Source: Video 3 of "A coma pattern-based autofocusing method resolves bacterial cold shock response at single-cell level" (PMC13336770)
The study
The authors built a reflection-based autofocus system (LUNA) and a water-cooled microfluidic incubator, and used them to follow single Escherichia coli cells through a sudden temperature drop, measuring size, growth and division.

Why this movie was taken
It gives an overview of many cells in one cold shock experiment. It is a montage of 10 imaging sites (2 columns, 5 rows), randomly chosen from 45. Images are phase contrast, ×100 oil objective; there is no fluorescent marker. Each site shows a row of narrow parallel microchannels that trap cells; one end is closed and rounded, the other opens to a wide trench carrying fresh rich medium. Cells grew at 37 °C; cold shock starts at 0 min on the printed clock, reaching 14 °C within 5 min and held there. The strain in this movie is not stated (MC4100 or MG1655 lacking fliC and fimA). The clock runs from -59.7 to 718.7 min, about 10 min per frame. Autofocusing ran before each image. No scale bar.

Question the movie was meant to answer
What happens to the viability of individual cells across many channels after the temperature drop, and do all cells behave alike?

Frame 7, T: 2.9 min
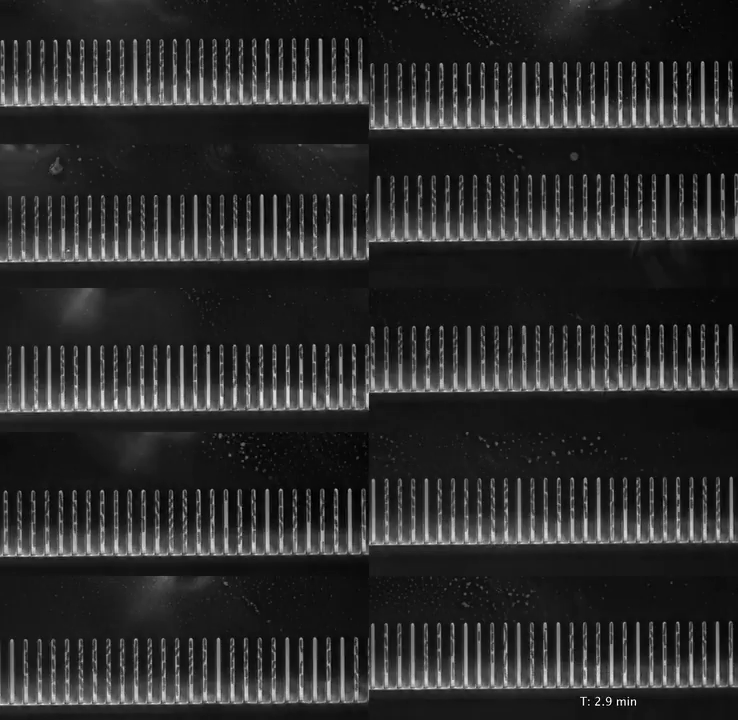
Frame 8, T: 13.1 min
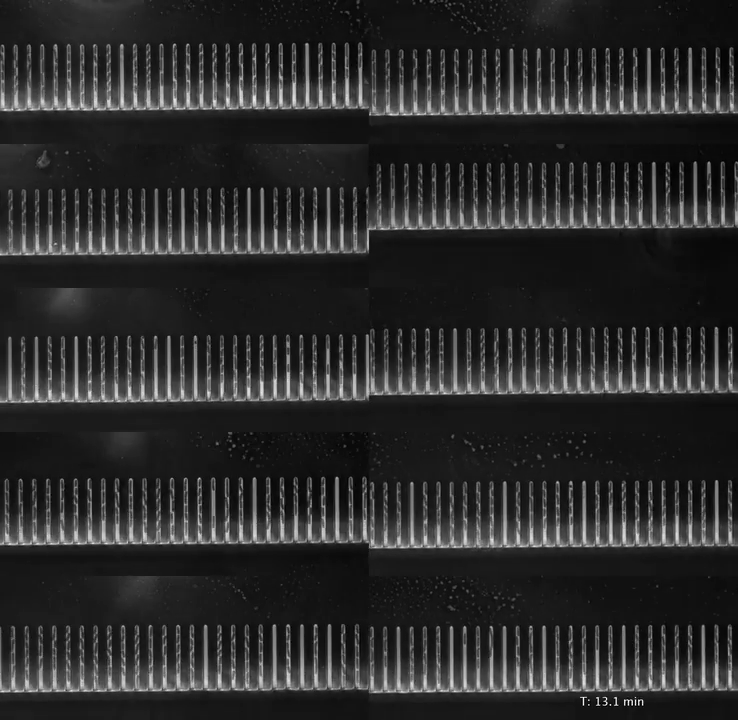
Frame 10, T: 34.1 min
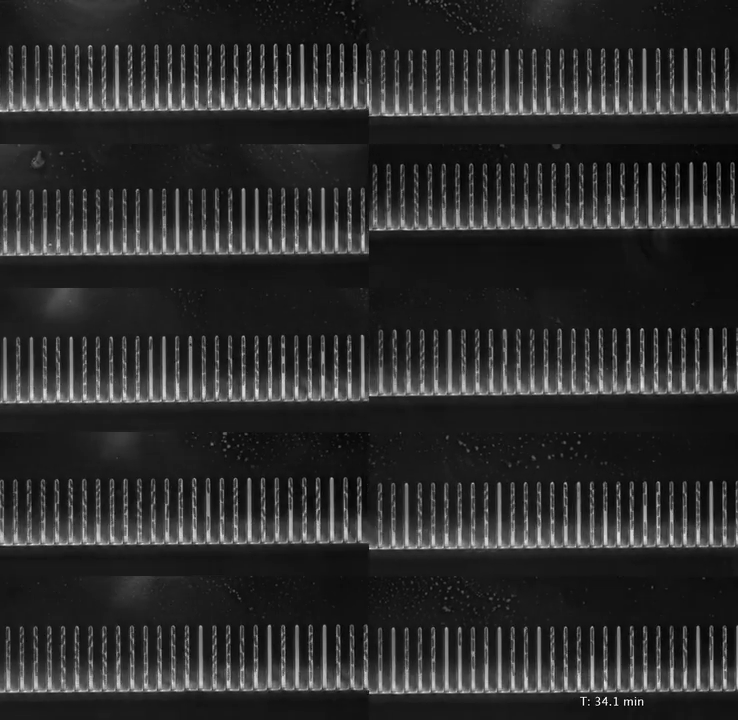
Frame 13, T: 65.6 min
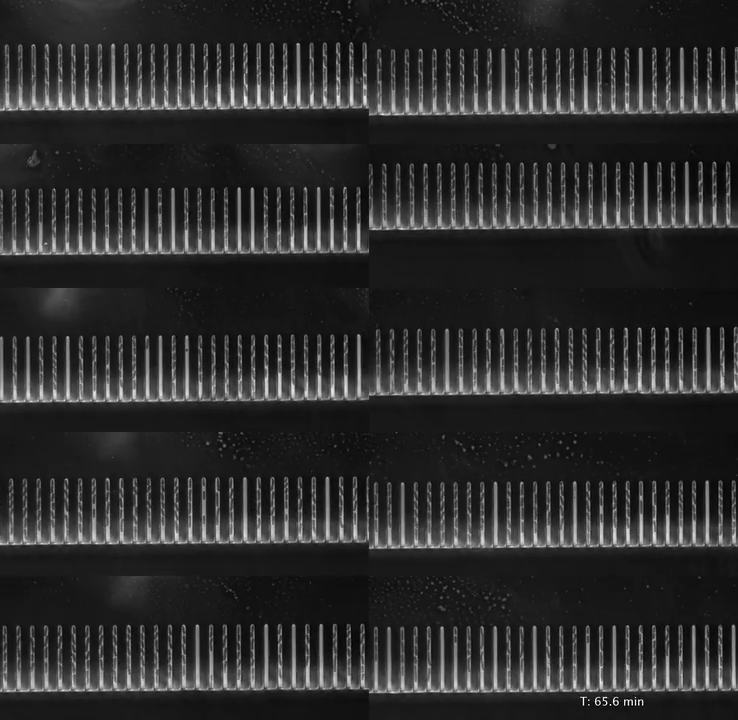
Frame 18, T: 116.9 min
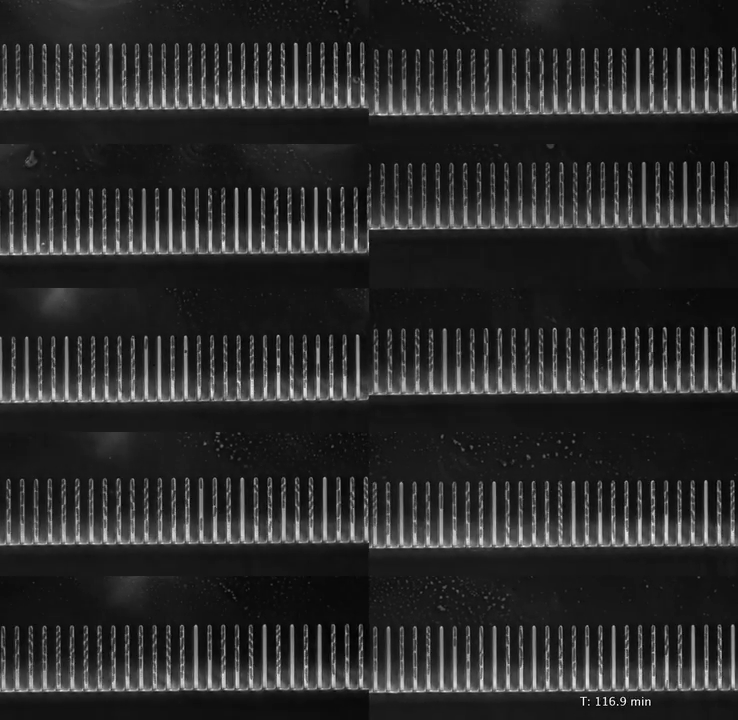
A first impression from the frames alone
Growth slows without an arrest and shows no later speed-up, unlike the textbook lag and recovery. Seen: rods lengthen 16-18% in the interval that includes cooling (to 13.1 min), then 13-18% over 13.1-34.1 min. Combined parent and daughter length then rises about 13% over 34.1-65.6 min. Later intervals stay at a doubling time of about 2-3 h through 718.7 min. Known: below 20 °C, E. coli cultures usually pause for one to several hours while bulk translation is repressed. Inference: the rate seems to relax over tens of minutes after the medium is already cold, to a steady value reached within about an hour. Ribosomes already initiated and existing wall precursors may carry growth across the translation block. The bulk 'lag' may partly be an averaging or optical density effect, since turbidity depends on cell size and refractive index as well as biomass. Few cells support this, and the dip at 34-65 min is within measurement error.

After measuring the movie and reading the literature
Chilled bacteria slow down, but most keep growing
After a sudden drop from 37 to 14 °C, E. coli in all 19 channels measured slowed within minutes but went on growing, settling over one to two hours at about a quarter to a third of the former rate with no later speed-up on average, which the source paper already reports.

The question was whether E. coli dropped suddenly from 37 to 14 °C stop growing, as flask cultures seem to do, or only slow down. The first reader measured a few rods by eye and saw slowing without a stop. That holds, though the montage is a poor place to prove it: its cells span about ten pixels and are sampled every ten minutes, and I did not re-measure the reader's own rods.

Video 2 shows one site at higher magnification every minute. In 19 straightened channels, growth was about 1.2 per hour before the shift, 0.64-0.70 at 2-7 min, 0.56-0.68 at 10-20 min, 0.44 at 20-30 min and 0.36-0.40 from 30 to 90 min, drifting to about 0.3 by two hours. All 19 channels grew at 10-30 min, as did 46 of 49 single cells fitted over 10-40 min and 54 of 58 over 30-60 min. The few near zero were not checked by eye, so a small stalled minority is possible. A frozen frame gave zero within 0.03 per hour, and channel length held steady, which excludes device contraction.

Some results went the other way. A cruder first read-out gave medians near zero in several bins; I dropped it because its mask was unstable. Area leaves room for a pause of a few minutes. Seven of 19 channels sped up slightly after 70 min, though the average did not. In the main movie the same method gives about 0.4 falling to about 0.2 per hour with no lasting recovery, at poor resolution.

The best reading is a kinetic slowdown during cooling, then slower readjustment in constant cold. That ribosomes already at work carry growth through is untested.

The source paper reports all of this: no immediate arrest, the same curve, phases ending near 2 h, already initiated synthesis, and an optical account of the flat optical density. The finding is not new.

One tension is worth passing on. Over two hours the chip rates add up to about 2.2-2.3-fold, and two example lineages pass about 1.4 cycles, whereas the flask gains about 9% dry mass and 1.45 times the cells. Scattering can hide a 9% rise but not a doubling. The flask lag may be largely real, with chip cells better fed or warmer; the objective carries a lens heater. I found no discussion of this gap in the passages read, and its cause cannot be tested here.

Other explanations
1) Focus, contraction or threshold artefact. For: contrast changes at the shift and the early area read-outs jump. Against: constant channel length, frozen-frame null near zero, growth continuing for two hours at constant temperature. 0.03.
2) A mixture of arrested and growing cells. For: up to 4 of 58 fits near zero. Against: the other 54 of 58, and 19 of 19 channels, grow. A substantial arrested fraction (above 20%): 0.04. A small one of a few per cent: cannot tell.
3) Cells warmer than the printed 14 °C, for example through the oil objective, which has a lens heater. For: an O157:H7 batch study gives doubling times of 1.93 h at 17 °C and 3.28 h at 14 °C; the chip shows about 1.9 h at 30-90 min. Against: different strain and medium; the incubator water was set to target. Not testable here; as a contributor, 0.25.
4) The bulk lag is only averaging or optics. For: the paper shows scattering depends on cell volume and that flask cells divide into smaller ones. Against: flask dry mass rises only about 9% and cell number about 1.45-fold in the 2 h, whereas chip rates integrate to about 2.2-2.3-fold. As the full explanation, 0.1.

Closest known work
Nearest: PMC13336770 (source paper, passages and figures opened): same finding, same experiment, larger sample, same no-arrest claim, same initiated-synthesis idea and an optical account of the lag. Nothing in the finding is left as new.
PMC4057180 (passages opened): E. coli O157:H7 shifted from 35 to 14 °C in batch; lag 1.95 h, then doubling 3.28 h, by optical density only. Same shift and lag, no single cells.
PMC3640066 (passages opened): single E. coli in the glucose-lactose shift; most cells arrest but some grow through the bulk lag. Same logic, different stress, and there the lag is real in most cells.
PMC5369309 (abstract only): long-term single-cell growth data; cold shock not mentioned.

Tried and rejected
Total dark area and summed darkness per channel: its medians near zero at 6-15 and 60-90 min spoke against continued growth; rejected because mask width varied and jumped at the shift and because it under-read growth at 37 °C. First segmentation with a biased channel centre: rejected on inspection. Area as main read-out: kept as a check, noisier per step than length (0.046 against 0.021). Main-movie late rates: indicative only, cells merged and fragmented. The low 7-10 min bin (0.38) was not read as a pause because a pooled 7-13 min window gives 0.65-0.71, but a pause of a few minutes is not excluded. Searches for an earlier single-cell cold-shock growth study found none beyond the source paper.

